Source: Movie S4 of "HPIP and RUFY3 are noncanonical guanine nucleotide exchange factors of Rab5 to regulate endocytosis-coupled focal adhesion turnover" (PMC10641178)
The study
The authors use siRNA knockdown in human MDA-MB231 breast cancer cells to ask how HPIP (a scaffold protein), RUFY3 and the early endosomal GTPase Rab5 relate to focal adhesion turnover, integrin trafficking and cell migration.

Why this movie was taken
It is one of five live-cell movies (S1-S5) of cells on fibronectin-coated plates, co-transfected with siRNA and red fluorescent Paxillin, a focal adhesion marker (called mCherry-Paxillin in the text, DsRed-Paxillin in the legend and methods). Conditions are control, HPIP, RUFY3, Rab5 or combined knockdown. The caption does not say which this is; by figure-legend order it would be Rab5 siRNA, but this is unsure. Single panel, red on black, fluorescence microscope, about 48 h after transfection. The printed clock runs from 00:00:00 to 01:28:30, apparently h:min:s (methods state 1 h of monitoring); about 60 distinct frames suggest roughly 90 s intervals. No scale bar is visible in the supplied frames.

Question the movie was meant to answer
How do Paxillin-labelled focal adhesions behave over time in this condition?

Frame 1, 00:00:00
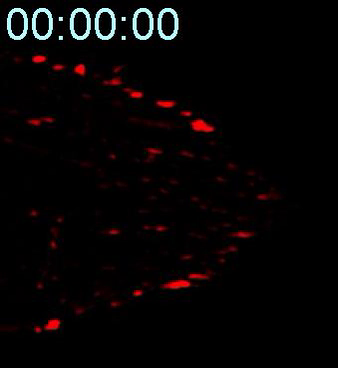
This breast cancer cell holds onto fibronectin through focal adhesions, where clustered integrins bind the matrix outside and are coupled inside to actin through talin, vinculin and the scaffold Paxillin. Tagged Paxillin therefore reports where adhesions exist and roughly how much of the protein each has recruited. In migrating cells generally, small adhesions form behind the advancing edge, and those under actomyosin pull enlarge and elongate. They must later disassemble, partly through integrin endocytosis, with Rab5 directing internalised receptors into early endosomes for sorting and recycling. The experiment asks whether adhesions still turn over when part of the HPIP-RUFY3-Rab5 set is depleted; this cell may be the Rab5 knockdown, but that is unconfirmed.

At the start the cell is well spread, with a broad, tapering region outlined by its adhesions. The largest, most Paxillin-rich plaques line its two flanks, while smaller, fainter ones are scattered beneath the interior and near the tip. Many are elongated roughly along the axis of the taper, which suggests stress fibres pull them in that direction, though actin is unlabelled. The strong flank plaques are probably mature and the faint dots either young or dissolving. One frame cannot separate these, nor show whether the tip is advancing; lifetimes and sliding will.

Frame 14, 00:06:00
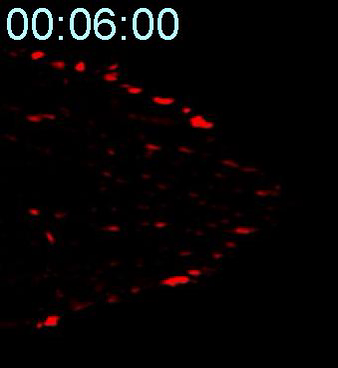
The cell keeps its main anchors while remodelling its smaller adhesions. Over six minutes nearly all the large Paxillin-rich plaques along both flanks persist with little change in size, so integrin-actin links there are stable on this timescale. All adhesions shift together by about the same amount, which points to stage drift rather than sliding.

Change is concentrated in weaker sites. Just behind the tip, on one margin, two faint dots gradually gain Paxillin and lengthen into streaks, as expected when young adhesions mature under actomyosin pull. Deeper in the cell, a loose row of dots gives way to one brighter, elongated adhesion, through growth of one site or merging with its neighbours. On the opposite flank, the plaque beside the largest one shortens and a small neighbour dims, probably partial disassembly.

So at least some of the faint dots were young, and assembly continues in this cell. The tip has not clearly advanced, and six minutes is too short to call the large plaques abnormally long-lived.

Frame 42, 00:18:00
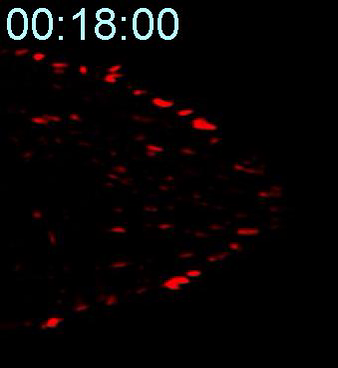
The cell is building and dismantling individual adhesions side by side while its largest anchors hold, now for 18 minutes. On one flank, a small dot wedged between two large plaques gradually recruits Paxillin and stretches into a streak parallel to its neighbours, probably maturing under stress-fibre tension. A site just tipward of the largest plaque, barely visible before, also strengthens to a clear dot. Farther back on that flank, a small cluster gains the most, enlarging into a branched adhesion, and a new elongated adhesion strengthens in the interior.

Loss is equally local. Two isolated rear interior adhesions steadily lose Paxillin, and two bright flank adhesions on either side of the growing cluster fall to about half their signal, so bleaching or focus alone cannot explain it. This is probably disassembly, through lost tension, integrin internalisation or both; Paxillin cannot distinguish them.

On the opposite flank, the plaque beside the largest one has not kept shrinking, which weakens my earlier disassembly reading. The tip has still not clearly advanced, so this is remodelling in place. Turnover is not abolished here, but whether it is slowed needs the control.

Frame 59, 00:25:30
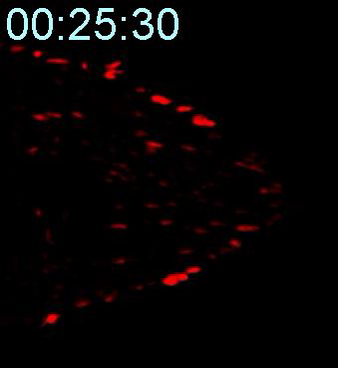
The cell keeps pruning its weaker adhesions while its main anchors hold, now beyond 25 minutes. The small site just tipward of the largest plaque steadily loses Paxillin and is back to a faint trace, so it has not matured so far. Its neighbour, the streak wedged between two large plaques, persists, probably because it engaged a stress fibre and the weak site did not.

On the same flank, an adhesion behind the large plaques, bright at the start, fades to a faint remnant. On the opposite flank, a streak toward the tip breaks into faint remnants, mostly within the first three minutes. Such piecemeal loss fits local disassembly, but Paxillin cannot show whether integrins are internalised.

Assembly continues too: a farther-back flank adhesion lengthens as its faint companion disappears, an interior dot toward the rear brightens and elongates, and a faint streak forms at the tip. These gains argue against bleaching alone. The tip still has not clearly advanced, so small adhesions turn over without obvious net migration.

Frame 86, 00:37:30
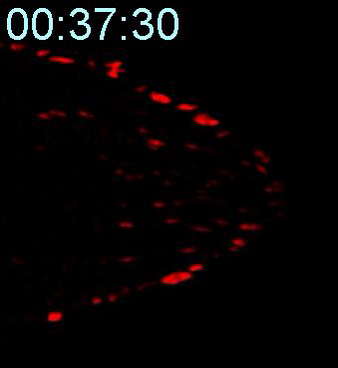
The cell is now shifting adhesions outward at one shoulder of the tip. There, streaks set slightly inside the margin lose Paxillin while faint sites just outside them strengthen into two short adhesions. This suggests a small local protrusion stabilised by new adhesions, although the membrane is unlabelled and the foremost tip has barely moved.

Just tipward of the largest plaque, the faint trace regains Paxillin from about 28 minutes and becomes a short streak, so a contact that weakens can still be rescued, probably by renewed coupling to actin.

Several interior adhesions move tipward farther than the main plaques, and a small one on the opposite flank creeps steadily along the margin, so drift alone no longer explains all displacement. They are probably treadmilling, gaining Paxillin tipward and losing it rearward, or sliding under actomyosin pull.

Meanwhile weak rear interior adhesions dissolve, mostly by 33 minutes. The main anchors persist beyond 37 minutes, so turnover remains selective.

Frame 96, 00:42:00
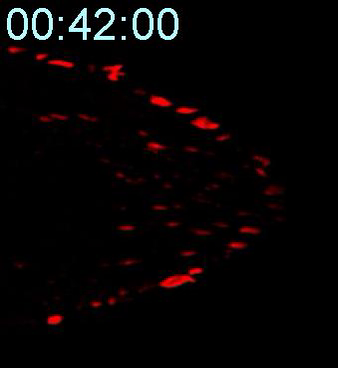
The cell continues to reshape its smaller adhesions around fixed anchors, now past 42 minutes, with most sites moving together as in stage drift. The clearest loss is a small flank adhesion just behind one of the large plaques: it holds until 40:30, then loses a large part of its Paxillin within about 90 seconds while that plaque stays strong. Such abrupt, neighbour-specific loss fits local disassembly.

Near the tip, the cell consolidates contacts. On the opposite flank, a two-part adhesion becomes a single elongated streak, leaving only faint Paxillin beside it, and at the foremost margin a dot and its diffuse neighbour merge into one patch. Probably Paxillin redistributes between adjoining integrin clusters as actin tension aligns them.

The re-formed streak tipward of the largest plaque strengthens, supporting its recovery. The biggest plaque on the opposite flank also extends a narrow point tipward, so a stable anchor can still remodel its end. The tip shows no clear advance.

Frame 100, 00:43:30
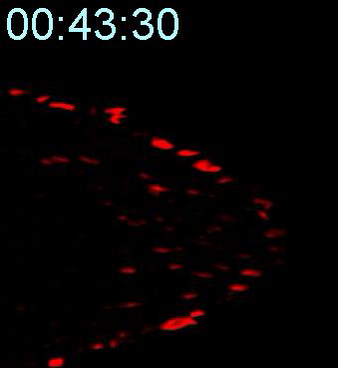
The cell keeps essentially the same adhesion pattern over these 90 seconds. Every site, from the flank plaques to the faint interior dots, is displaced together by nearly the same distance while their spacing is preserved. Adhesions on both flanks and the tip could not all slide sideways in step without deforming the cell or rupturing their fibronectin links, so this is a stage or field shift, not migration.

With that shift set aside, the main anchors remain in place, now past 43 minutes, and their integrin-actin links evidently stay intact. The small flank adhesion behind the large plaque continues to lose Paxillin and is now barely detectable, split into faint traces, while the plaque itself stays strong. That extends the local disassembly already under way. The recovered streak tipward of the largest plaque and the tip contacts persist. Other differences are too small to call turnover from one interval, and the tip has not advanced relative to the anchors.

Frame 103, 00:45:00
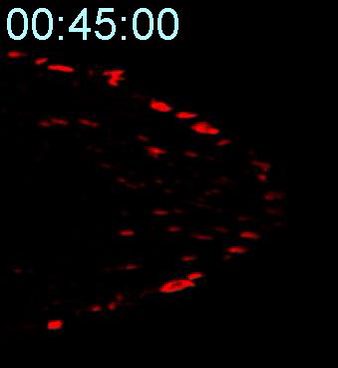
The cell keeps its adhesion pattern through another 90 seconds, with no clear new assembly or loss. Adhesions on both flanks, in the interior and at the tip are again displaced together, this time back almost to where they were before the previous jump, with their spacing preserved. A round trip of this kind is a stage or field shift being corrected, since integrins bound to fibronectin could not release and re-form everywhere in step.

With that shift removed, the main anchors have held for 45 minutes, so their integrin-actin links probably remain under steady load. A constant outline does not mean static protein: in other cells about 40% of paxillin stays bound in an adhesion for over half an hour while the rest exchanges faster (PMC6639384). The small flank adhesion behind the large plaque is down to a barely visible trace, consistent with the end of its disassembly, while the plaque beside it stays strong. The recovered streak and the tip contacts persist, and the tip has not advanced relative to the anchors. Stability over one interval does not show that turnover is impaired.

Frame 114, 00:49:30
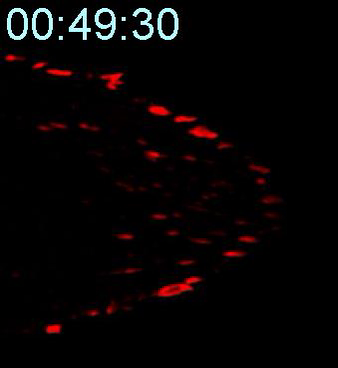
The cell is tidying up small adhesions near its margins while its main anchors hold, now for almost 50 minutes. On the opposite flank, behind the biggest plaque, two neighbouring dots become joined within about 90 seconds and condense into one short adhesion set across the margin rather than along the taper. Paxillin probably filled the gap between adjoining integrin clusters; the odd angle may reflect where the dots lay rather than the direction of pull.

Nearer the tip on that flank, the remnant beside the consolidated streak disappears by 48 minutes while the streak stays strong and lengthens slightly, completing the earlier consolidation. At the tip shoulder, a hooked adhesion straightens into a single streak, perhaps by trimming its side branch.

Several weak interior sites also dim, but modestly enough that bleaching or focus could contribute. The trace behind the large plaque still lingers, so its disassembly is not quite finished. The tip has not advanced relative to the anchors.

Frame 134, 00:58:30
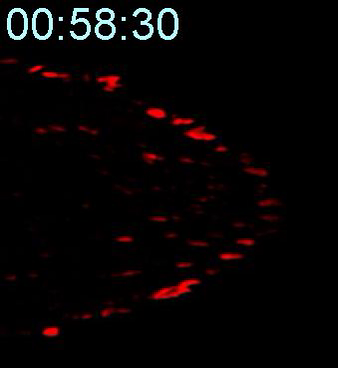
The cell is fusing neighbouring contacts into larger adhesions while its anchors hold, now past 58 minutes. On the opposite flank, the biggest plaque joins the smaller one just tipward of it, though its body becomes thinner and more ragged, so an anchor can persist while its interior remodels. Behind it, the short crosswise adhesion links with a faint neighbour from about 55 minutes and now runs mostly along the margin. This supports the idea that its odd angle reflected where the dots lay. Actin tension probably realigns it.

A faint new site also builds tipward of that plaque. At the tip shoulder, a dot just inside the margin disassembles by about 57 minutes as faint Paxillin gathers on the shoulder's outer side, and a streak at the tip strengthens.

The rearmost visible adhesion on the first flank dims after 54 minutes, and an interior dot nearly disappears. Turnover therefore continues at small sites, without clear tip advance. Whether the anchors are unusually long-lived still requires the control.

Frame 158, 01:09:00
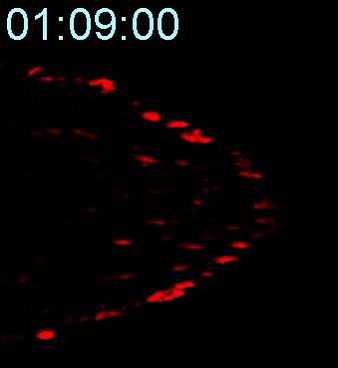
The cell dismantles the recovered contact just tipward of its largest first-flank plaque while that plaque and the other anchors hold, now to 69 minutes. This streak is still clear at 63 minutes, loses most of its Paxillin by 64:30 and is gone by 66, whereas its neighbours stay strong. A contact that had held as a streak since before 37 minutes is thus lost within about three minutes, as expected if its integrin-actin link suddenly failed. By 69 minutes faint Paxillin has gathered farther tipward along that margin, probably a new young site.

Toward the rear of the same flank, a long, bright adhesion loses nearly two thirds of its signal, so disassembly is not confined to faint contacts. The short adhesion next to it stays, while the one behind it nearly fades as it nears the edge of view.

The cell also condenses contacts. On the opposite flank, the adhesion behind the biggest plaque and its tipward neighbour become one continuous streak, while the dots behind them fade. Near the interior centre, a scattered group gives way to one brighter dot. Behind a large first-flank plaque, a trace regains some Paxillin at the end. Apart from the shared drift, the tip shows no clear advance.

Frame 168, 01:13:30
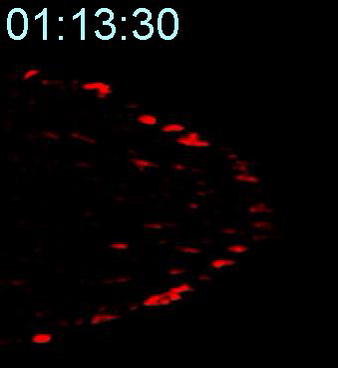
The cell mostly holds its adhesion pattern, pruning a few weak sites while both flanks stay anchored, now beyond 73 minutes. The trace behind the large first-flank plaque fades by 72 minutes and is only faintly visible at the end, while that plaque keeps its Paxillin. Integrin clusters there still form without becoming stable, probably because they fail to gain a lasting actin link. Farther back on the same flank, the long adhesion that was already dissolving loses more than half of what remained, while the short one beside it brightens. Such opposite changes in neighbours fit local disassembly, not bleaching.

On the opposite flank, the biggest plaque stays joined to its tipward neighbour, although its body remains uneven, consistent with internal rearrangement without release. The faint sites gathered tipward along the first flank persist but have not matured into a strong streak. Nearly all remaining displacement is shared drift, and the tip has not advanced relative to the anchors.

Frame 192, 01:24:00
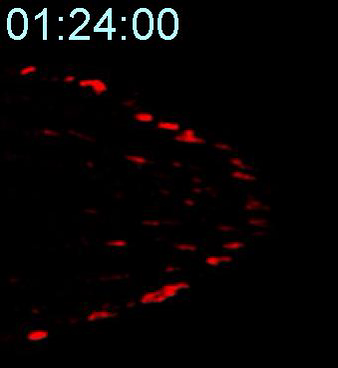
The cell rebuilds small first-flank contacts, now to 84 minutes. Tipward of the largest plaque there, a streak forms from about 76 minutes and is clear by 78. It lies about one adhesion length tipward and outward of the contact lost earlier, near the faint Paxillin that had gathered along that margin, so it is probably a new contact, not the old one rebuilt. Next to it, the faint shoulder sites condense into an elongated adhesion. Behind the oval plaque, the trace nearly triples into a clear streak at 78, then falls by about half by 84: a complete try-and-fail cycle. Farther back, a dot behind the hooked plaque strengthens as the long adhesion beyond it vanishes. These gains argue against bleaching as the main change.

The largest first-flank plaque itself now thins by about a quarter, partly at its tipward end, while the streak wedged beside it does not, so even an anchor can give up Paxillin.

On the opposite flank, a dot between the biggest plaque and the tip contacts mostly dissolves by about 76 minutes and is gone by 80, and a nearby interior streak shrinks. The biggest plaque becomes more continuous with its tipward neighbour. The tip has not advanced relative to the anchors, so turnover continues without visible net migration.

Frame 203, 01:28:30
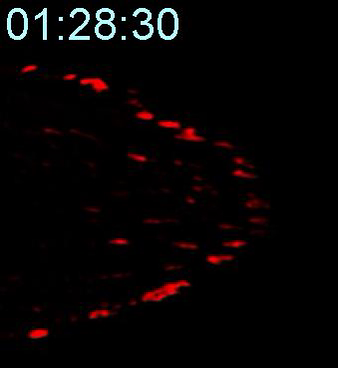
The cell ends the movie still testing weak contacts between anchors that have now held for 88.5 minutes. On the first flank, the gap behind the oval plaque regains Paxillin: a faint trace strengthens, a second dot appears just outside it by 85:30 and becomes clearer by 87 minutes, and weak signal reaches toward the plaque. This suggests renewed integrin clustering, so the loss there by 84 minutes did not end assembly in that region. The dot behind the hooked plaque also lengthens into a short streak, probably under growing actin tension.

On the opposite flank, the adhesion behind the biggest plaque loses its thin tipward end. The nearby interior streak that had shrunk spreads out again but becomes about a third fainter, so it is probably still losing Paxillin. One interior dot nearly fades.

Overall, small adhesions turn over repeatedly beside persistent anchors, without clear tip advance. Whether the anchors' longevity reflects the knockdown still requires the control, and integrin trafficking is unlabelled.

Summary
This breast cancer cell grips fibronectin through integrin adhesions, where Paxillin serves as a scaffold between receptors and the actin-linked machinery. Small contacts mature or dissolve, while several larger ones hold as anchors. Over 88.5 minutes the largest plaque on each flank, an oval neighbour on the first flank and a rearward plaque on the opposite one all persisted, although the largest first-flank plaque lost about a quarter of its Paxillin late on. Anchors were also made: a small first-flank cluster more than doubled its Paxillin by about 25 minutes and lasted, as did a dot wedged between two plaques. Large adhesions could be lost too. Two bright first-flank ones present at 00:00 dimmed strongly by 25:30 and were nearly gone by 45:00, and a rear one grew about threefold by 45 minutes, then lost over 80% by 75.

Between the anchors, the cell kept assembling and dismantling weaker contacts. The site tipward of the largest first-flank plaque weakened by about 25 minutes, recovered to a streak by 37, vanished between 63 and 66, and from about 78 was succeeded by a new streak slightly farther tipward. Shoulder contacts formed by about 37 minutes and condensed later. On the opposite flank, the biggest plaque joined its neighbour by 58:30 and stayed joined. Much of the displacement was stage drift, including a jump at 43:30 that reversed at 45:00, and the tip made no clear advance.

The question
In this cell, Paxillin-labelled adhesions behave in two ways. Small ones appear, lengthen, fuse or dissolve within minutes to tens of minutes, while several large flank plaques outlast the recording. Comparing 00:00:00 with 00:25:30, 00:45:00 and 01:28:30 shows this persistence and the loss of two bright adhesions; the 63:00–66:00 interval shows fast disassembly, and about 78 minutes shows new growth. Total Paxillin signal did not fall overall, so bleaching is not the main cause of the losses.

The movie answers the descriptive question clearly for one cell, but not whether knockdown slows turnover. Turnover is not abolished. Long-lived anchors alone are weak evidence: in other cells focal adhesions last about 20 to 90 minutes, 55 on average (PMC6639384). In companion Movie S1, presumably the control by legend order but unconfirmed, 5 of 8 initially bright adhesions remained after 84 minutes, against about 8 of 12 here. These are single cells with different displays, so more cells and confirmed siRNA identity are needed; integrin trafficking and Rab5 are not visible.

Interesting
First, the margin tipward of the largest first-flank plaque and the gap behind the oval plaque assembled contacts repeatedly. Retained matrix, integrins or actin may favour these regions; repeated disassembly and reassembly of young adhesions is recognised elsewhere (PMC10325090). I am confident of the recurrence, but the last tipward streak lay about one adhesion length from its predecessor, so reuse of exactly the same site is doubtful there. Imaging Paxillin with labelled fibronectin, integrin and actin would test this.

Second, an elongated interior adhesion nearer the opposite flank moved tipward throughout, by about 5% of the visible cell length, while several first-flank adhesions shifted or extended rearward by roughly 3 to 4%. Both ends of the interior one moved, so it could be treadmilling, gaining Paxillin in front and losing it behind, or sliding under tension. The opposite movements are fairly certain, since drift cannot produce them; the mechanism is not. Photobleached marks within the adhesion, together with integrin and traction imaging, would separate the two.

Third, the biggest opposite-flank plaque had a Paxillin-poor centre at 45:00, then a ragged body as it fused. Its core may lose Paxillin while its edges remain attached, or it may be a bundle of smaller adhesions. I am only moderately sure, since display saturation and compression affect texture. Super-resolution imaging of Paxillin, integrin and vinculin, with FRAP, would test both.

